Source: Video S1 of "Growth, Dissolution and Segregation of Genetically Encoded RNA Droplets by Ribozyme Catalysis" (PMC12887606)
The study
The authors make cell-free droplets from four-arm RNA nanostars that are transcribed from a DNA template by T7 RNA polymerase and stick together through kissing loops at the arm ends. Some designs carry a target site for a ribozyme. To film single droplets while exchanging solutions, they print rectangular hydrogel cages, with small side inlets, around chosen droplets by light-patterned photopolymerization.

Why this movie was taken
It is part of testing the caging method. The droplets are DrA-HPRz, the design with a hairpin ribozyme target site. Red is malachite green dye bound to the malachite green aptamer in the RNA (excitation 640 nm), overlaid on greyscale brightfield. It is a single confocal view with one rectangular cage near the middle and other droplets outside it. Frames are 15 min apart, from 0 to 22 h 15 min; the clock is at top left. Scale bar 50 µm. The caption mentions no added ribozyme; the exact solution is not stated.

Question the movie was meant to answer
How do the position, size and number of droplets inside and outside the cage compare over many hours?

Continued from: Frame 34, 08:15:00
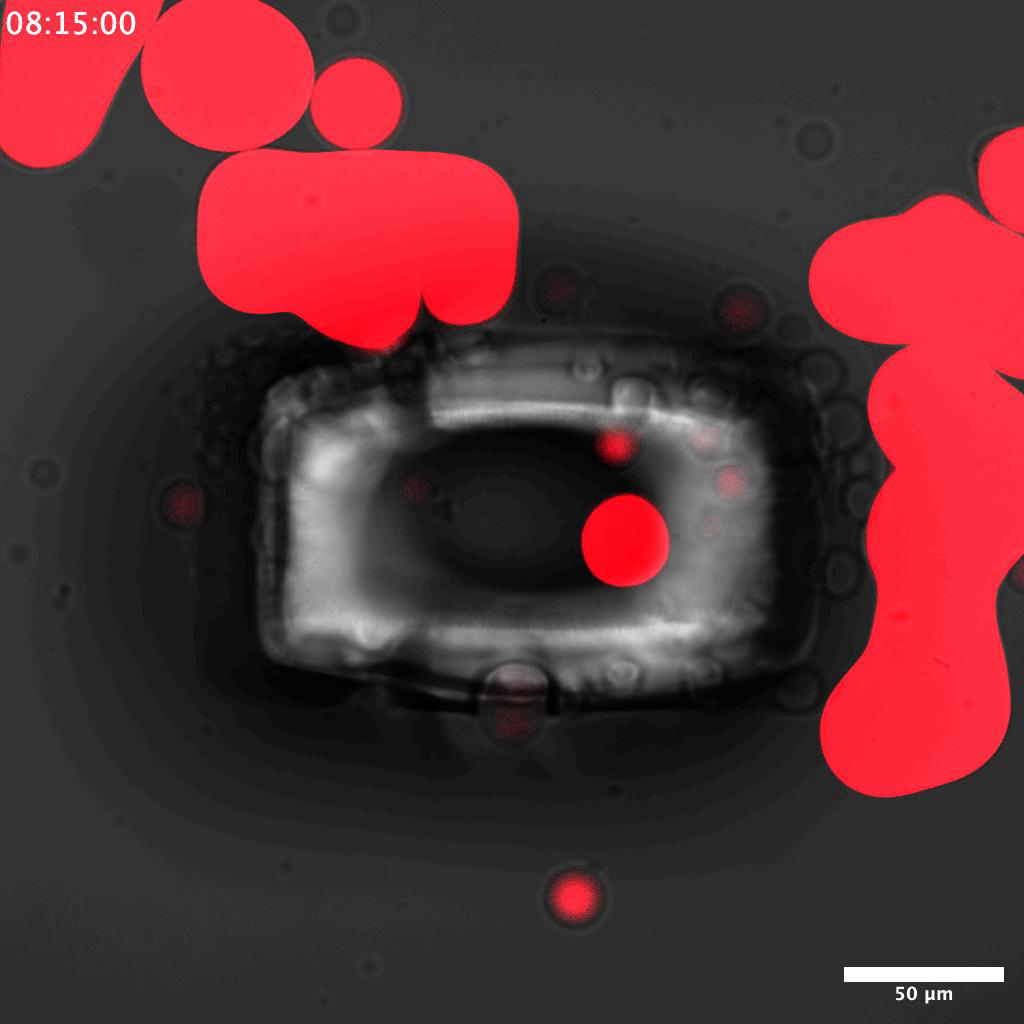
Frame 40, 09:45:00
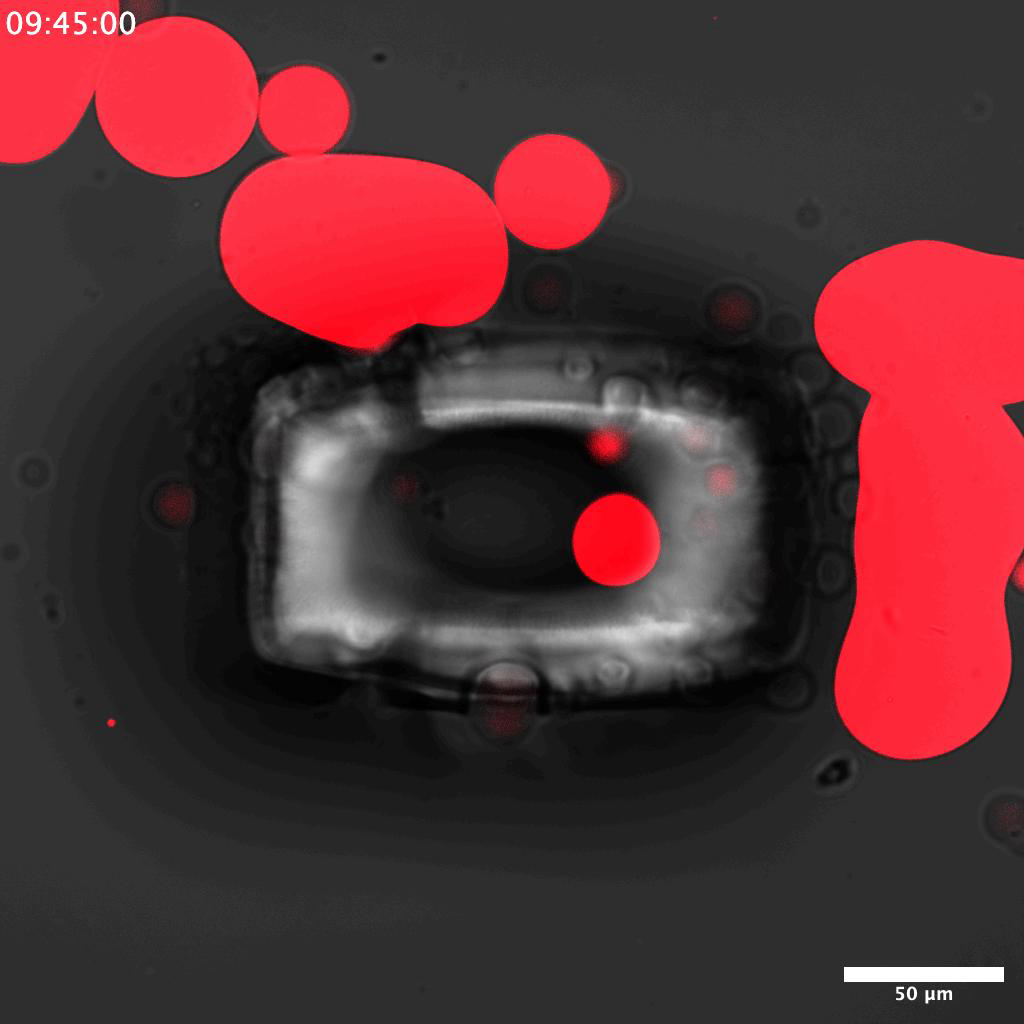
Surface tension keeps compacting the fused RNA outside the cage. The branched body shortens from about 100 to 90 µm, and the notch left by its former bay droplet nearly vanishes, making a smooth bean still pinned at the cage corner. The network on the right contracts along its long axis by roughly 26 µm, both ends moving inward. Its upper junction broadens from about 27 to 40 µm and its scalloped flank straightens, as expected if kissing-loop exchange lets RNA flow into concave regions.

Contact still does not ensure fusion. A 36 µm droplet leaves the upper right network and travels about 145 µm in bursts, reaching the branched body by 09:30 without visibly fusing. The large droplet that abutted the body at 08:15 slides off by about 15 µm, so they had not merged; a solution film probably separated them.

The droplet below the cage leaves by 08:30, whereas the caged droplet remains 27–29 µm and fixed relative to the walls.

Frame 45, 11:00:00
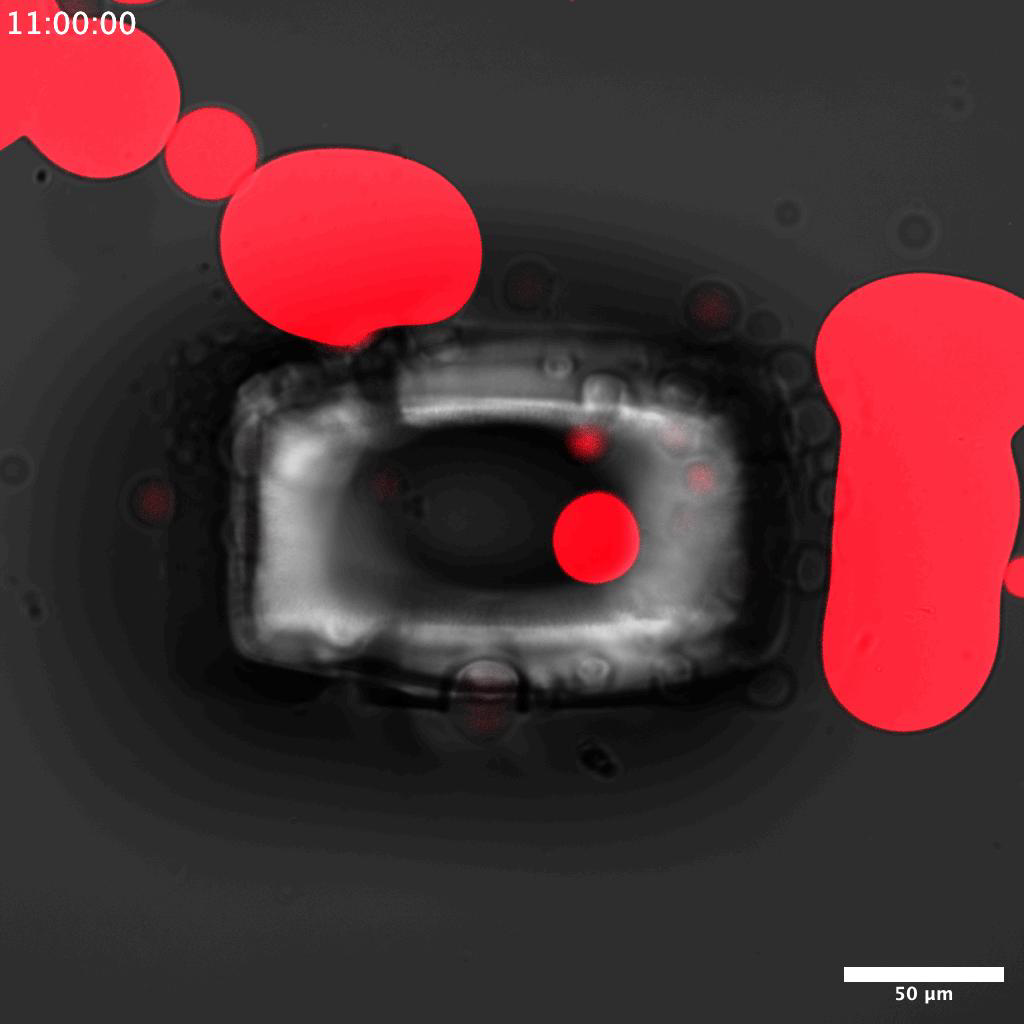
Surface tension is still compacting the fused RNA outside the cage. The bean-shaped body shortens from about 90 to 82 µm at nearly constant height, pinned at the cage corner. The right-hand network contracts from about 162 to 144 µm, and its upper junction widens from roughly 42 to 54 µm. This fits kissing-loop exchange letting RNA flow from the convex ends into the waist.

Weak contact separates again. The 36 µm droplet passes over the bean by 10:00 and leaves above by 10:45, so it had not fused. A 28 µm droplet slides along the bean to its outer shoulder and stays round, probably kept apart by a solution film. At the upper-left edge, however, a narrow contact between two larger droplets broadens into a smooth neck from about 10:30, indicating fusion.

Free droplets mostly travel leftward, suggesting renewed flow. The caged droplet remains 27–29 µm and fixed relative to the walls; their shared 6 µm shift is probably stage drift.

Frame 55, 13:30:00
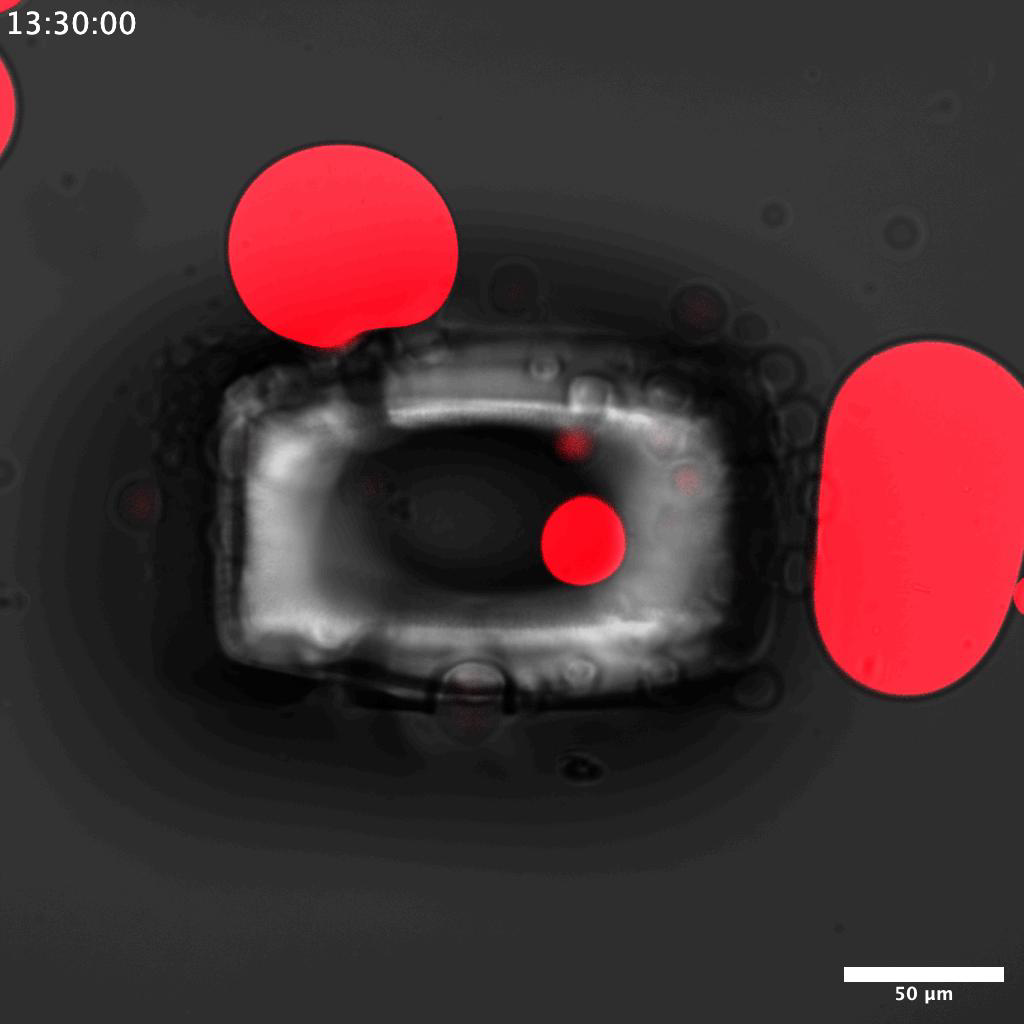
Surface tension has now erased the last sign that the network on the right was built from several droplets. Its waist, about 54 µm wide at 11:00, fills steadily and is gone by about 12:45, leaving a smooth capsule that shortens from roughly 144 to 111 µm as both ends draw inward. Its waist grows as its length falls, so RNA is being redistributed, probably by kissing-loop exchange; shrinkage alone would not explain this. Taking hours to relax still points to a very viscous liquid rather than a set gel.

The bean shortens more slowly, from about 82 to 72 µm, and is nearly round except where it meets the cage corner, where gel contact probably preserves the dent. The 28 µm droplet is gone from its shoulder by 11:15; neither the bean nor the fused body beside it shows a matching bulge, so it probably drifted away unfused. That fused body at upper left also drifts mostly out of view.

The caged droplet remains 26–28 µm and moves only with its walls, by about 4 µm.

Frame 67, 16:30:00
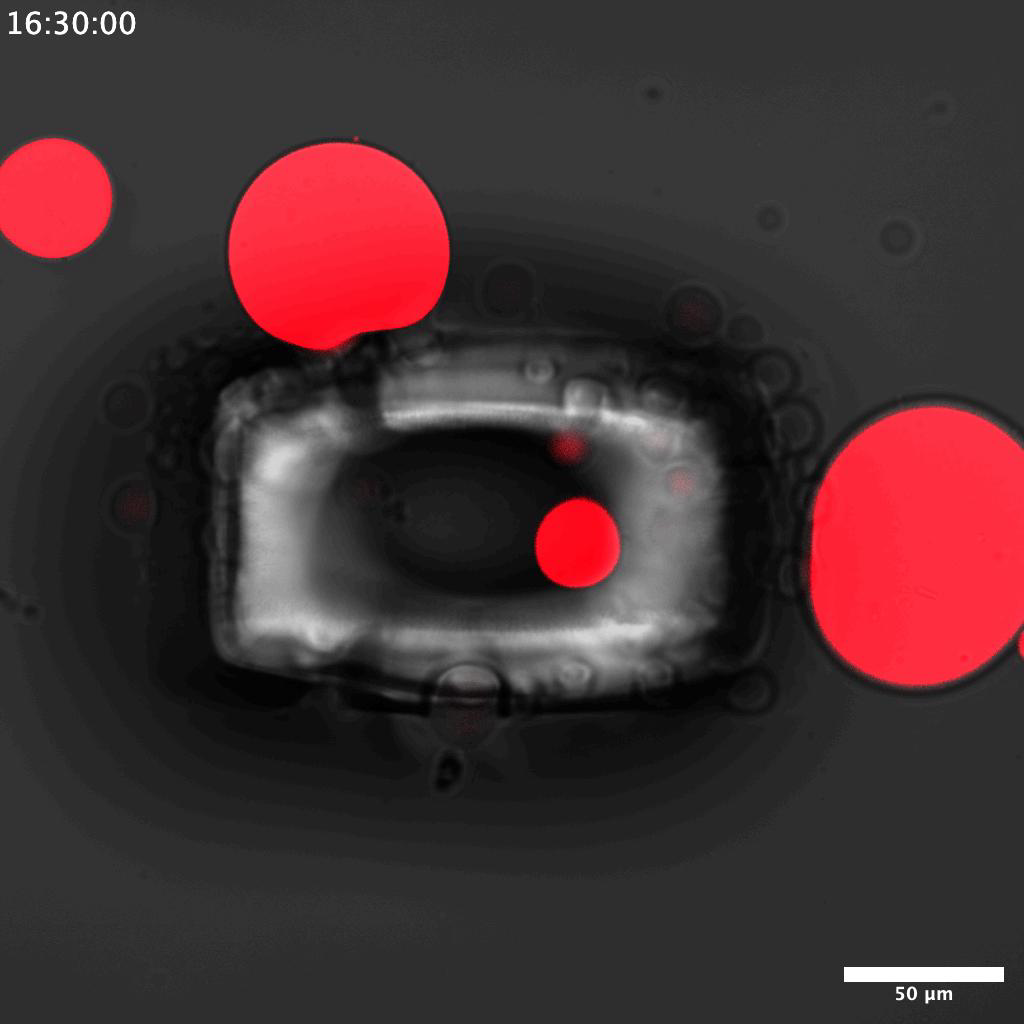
Surface tension is still rounding the fused RNA outside the cage, but the pull is weakening as the shape nears a sphere. The capsule on the right shortens from about 111 to 88 µm, losing roughly 6 µm in the first half hour and 2 µm in the last. Such slowing is typical of viscous relaxation, because less excess surface remains to drive kissing-loop exchange and flow. Its upper end does most of the moving, so slight downward drift or drag near the wall probably adds to the contraction.

The pinned bean narrows from about 72 to 69 µm and keeps its dent where it meets the gel. By 13:45 a round 37 µm droplet has entered at upper left. The last edge of the fused body is still in view beside it, so the two are different. From about 14:30 it barely moves, so flow is weak there, although a dark particle below the cage starts drifting after 16:00.

The caged droplet stays 26–28 µm and fixed relative to the walls. Its section regains about 5% in area from 15:30 to 16:30 as its neighbours brighten and the upper-left droplet widens too, a shared reversal that points to focus drift. Without partners it has not grown overall, which supports fusion, rather than continued condensation, as the main source of large droplets outside.

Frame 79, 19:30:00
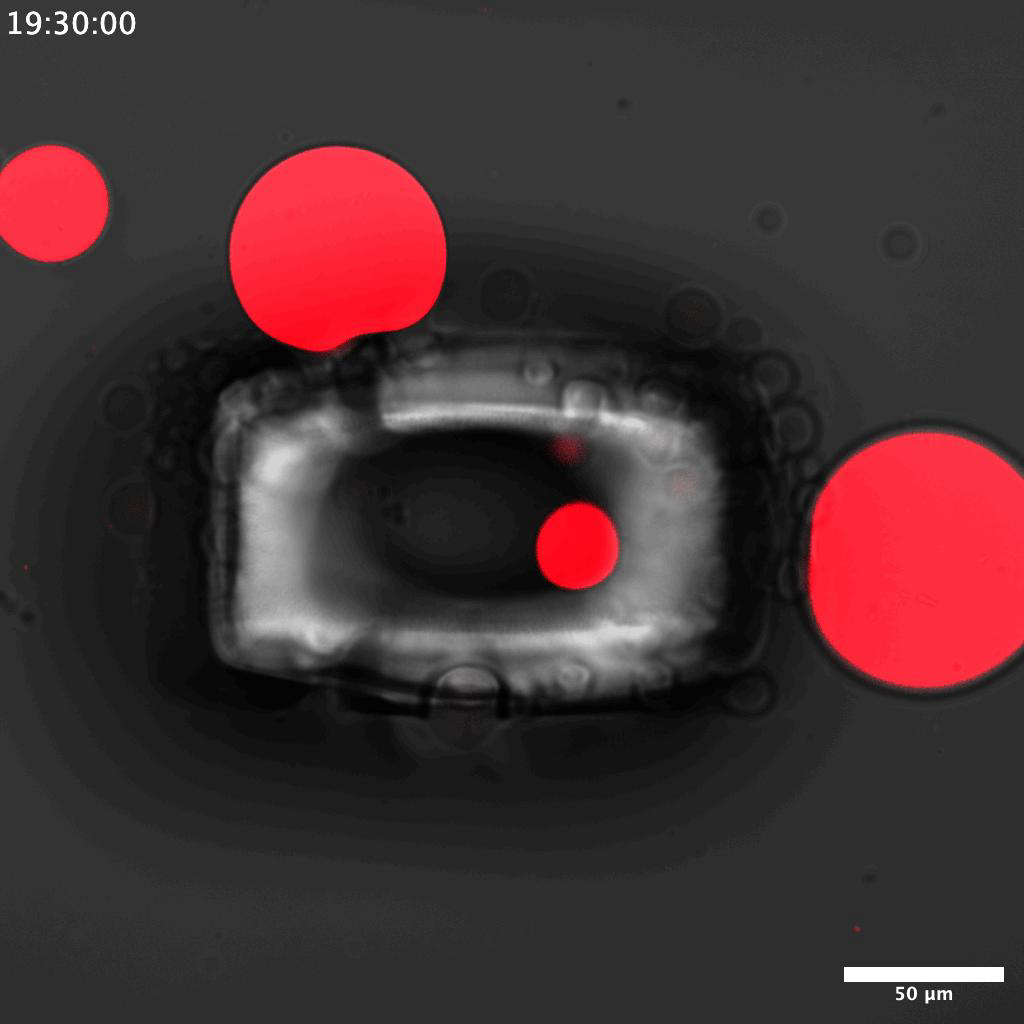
The large RNA droplet on the right is not finished merging. A neighbour at the field edge, separated by a thin gap at 16:30, touches it by about 17:30 and is joined by 18:00. The notch between them flattens by 18:30 and is smooth by 19:30, as expected if surface tension pulls RNA into the concave join while kissing loops re-pair. The body's height falls from about 88 to 80 µm, so relaxation and this fusion probably both contribute, though its far side is out of view.

Flow persists: a dark particle drifts left from the cage's lower inlet at about 1 µm per minute, yet the large droplets stay put, probably settled or adhering.

The caged droplet holds its position at about 26 by 28 µm. It, the bean and the upper-left droplet each measure roughly 1 µm less, and the caged droplet's small neighbours dim with them. Because all of these rose together before 16:30, focus drift is the likeliest cause; slow RNA loss or network compaction could still add to it.

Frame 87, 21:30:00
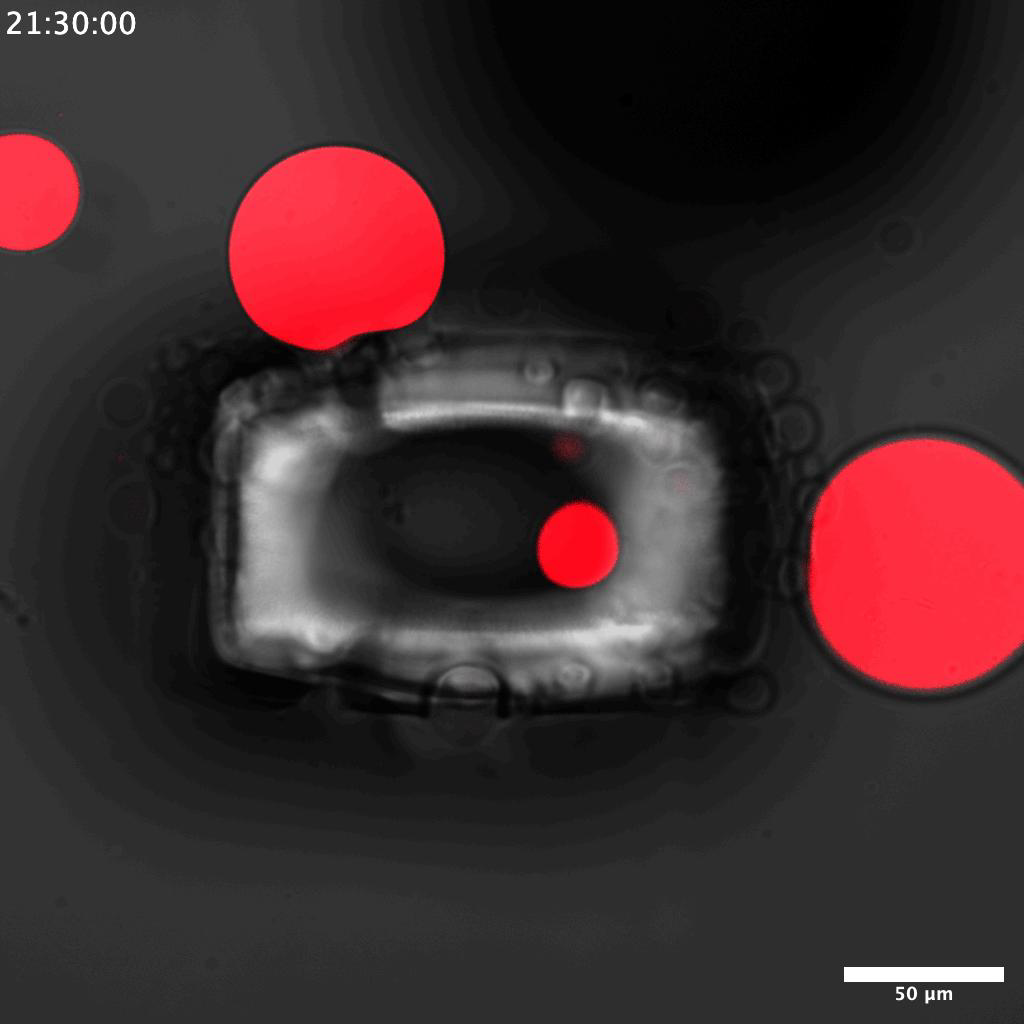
The upper-left RNA droplet is free to move, so "settled or adhering", my suggestion at 19:30, does not hold for it. It barely shifts until about 20:15, then drifts left and, from 20:30, also outward from the cage, covering roughly 9 µm in the last hour. It stays round and about 36 µm wide, as expected if weak flow carries it without deforming it. The move follows a large blurred shadow, perhaps a bubble, which may have disturbed the solution; it also hides unlit droplets above the cage, so their fading is not evidence of loss.

The large droplet on the right lowers its height from about 81 to 78 µm, mostly at the top, so late relaxation after its fusion probably continues, slowly. The bean hardly changes and keeps its dent at the gel, consistent with pinning. The caged droplet holds its place at 25–27 µm, and any shrinkage is near the measurement limit. No new contact or fusion is visible.

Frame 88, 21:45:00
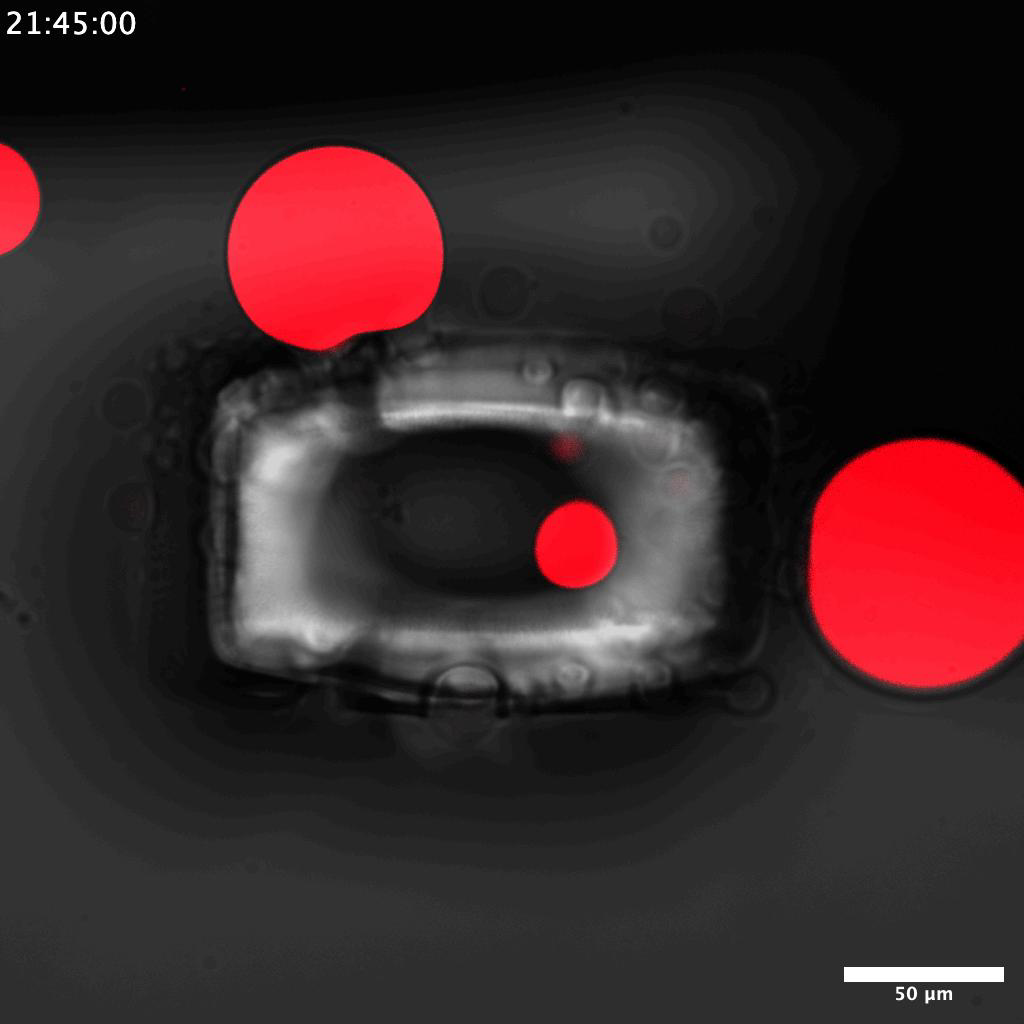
Flow is now carrying the free RNA droplet at upper left out of view. It moves about 12 µm leftward in 15 minutes, more than it covered in the previous hour, and shifts about 2–3 µm toward the level of the cage, reversing its earlier outward drift. Its visible edge stays smooth and round, so the flow still seems too weak to deform the condensed network. The speed-up comes as the broad shadow changes shape, which fits a moving bubble or interface disturbing the solution, though the movie cannot prove that link.

The motion is not shared: the bean stays pinned with its dent, at about 67 µm wide, and the large right-hand droplet holds its place, perhaps through contact with a surface. The caged droplet remains about 25–27 µm and moves less than 1 µm, together with its walls. Unlit droplets above the cage reappear as the shadow shifts, confirming that they were hidden rather than lost.

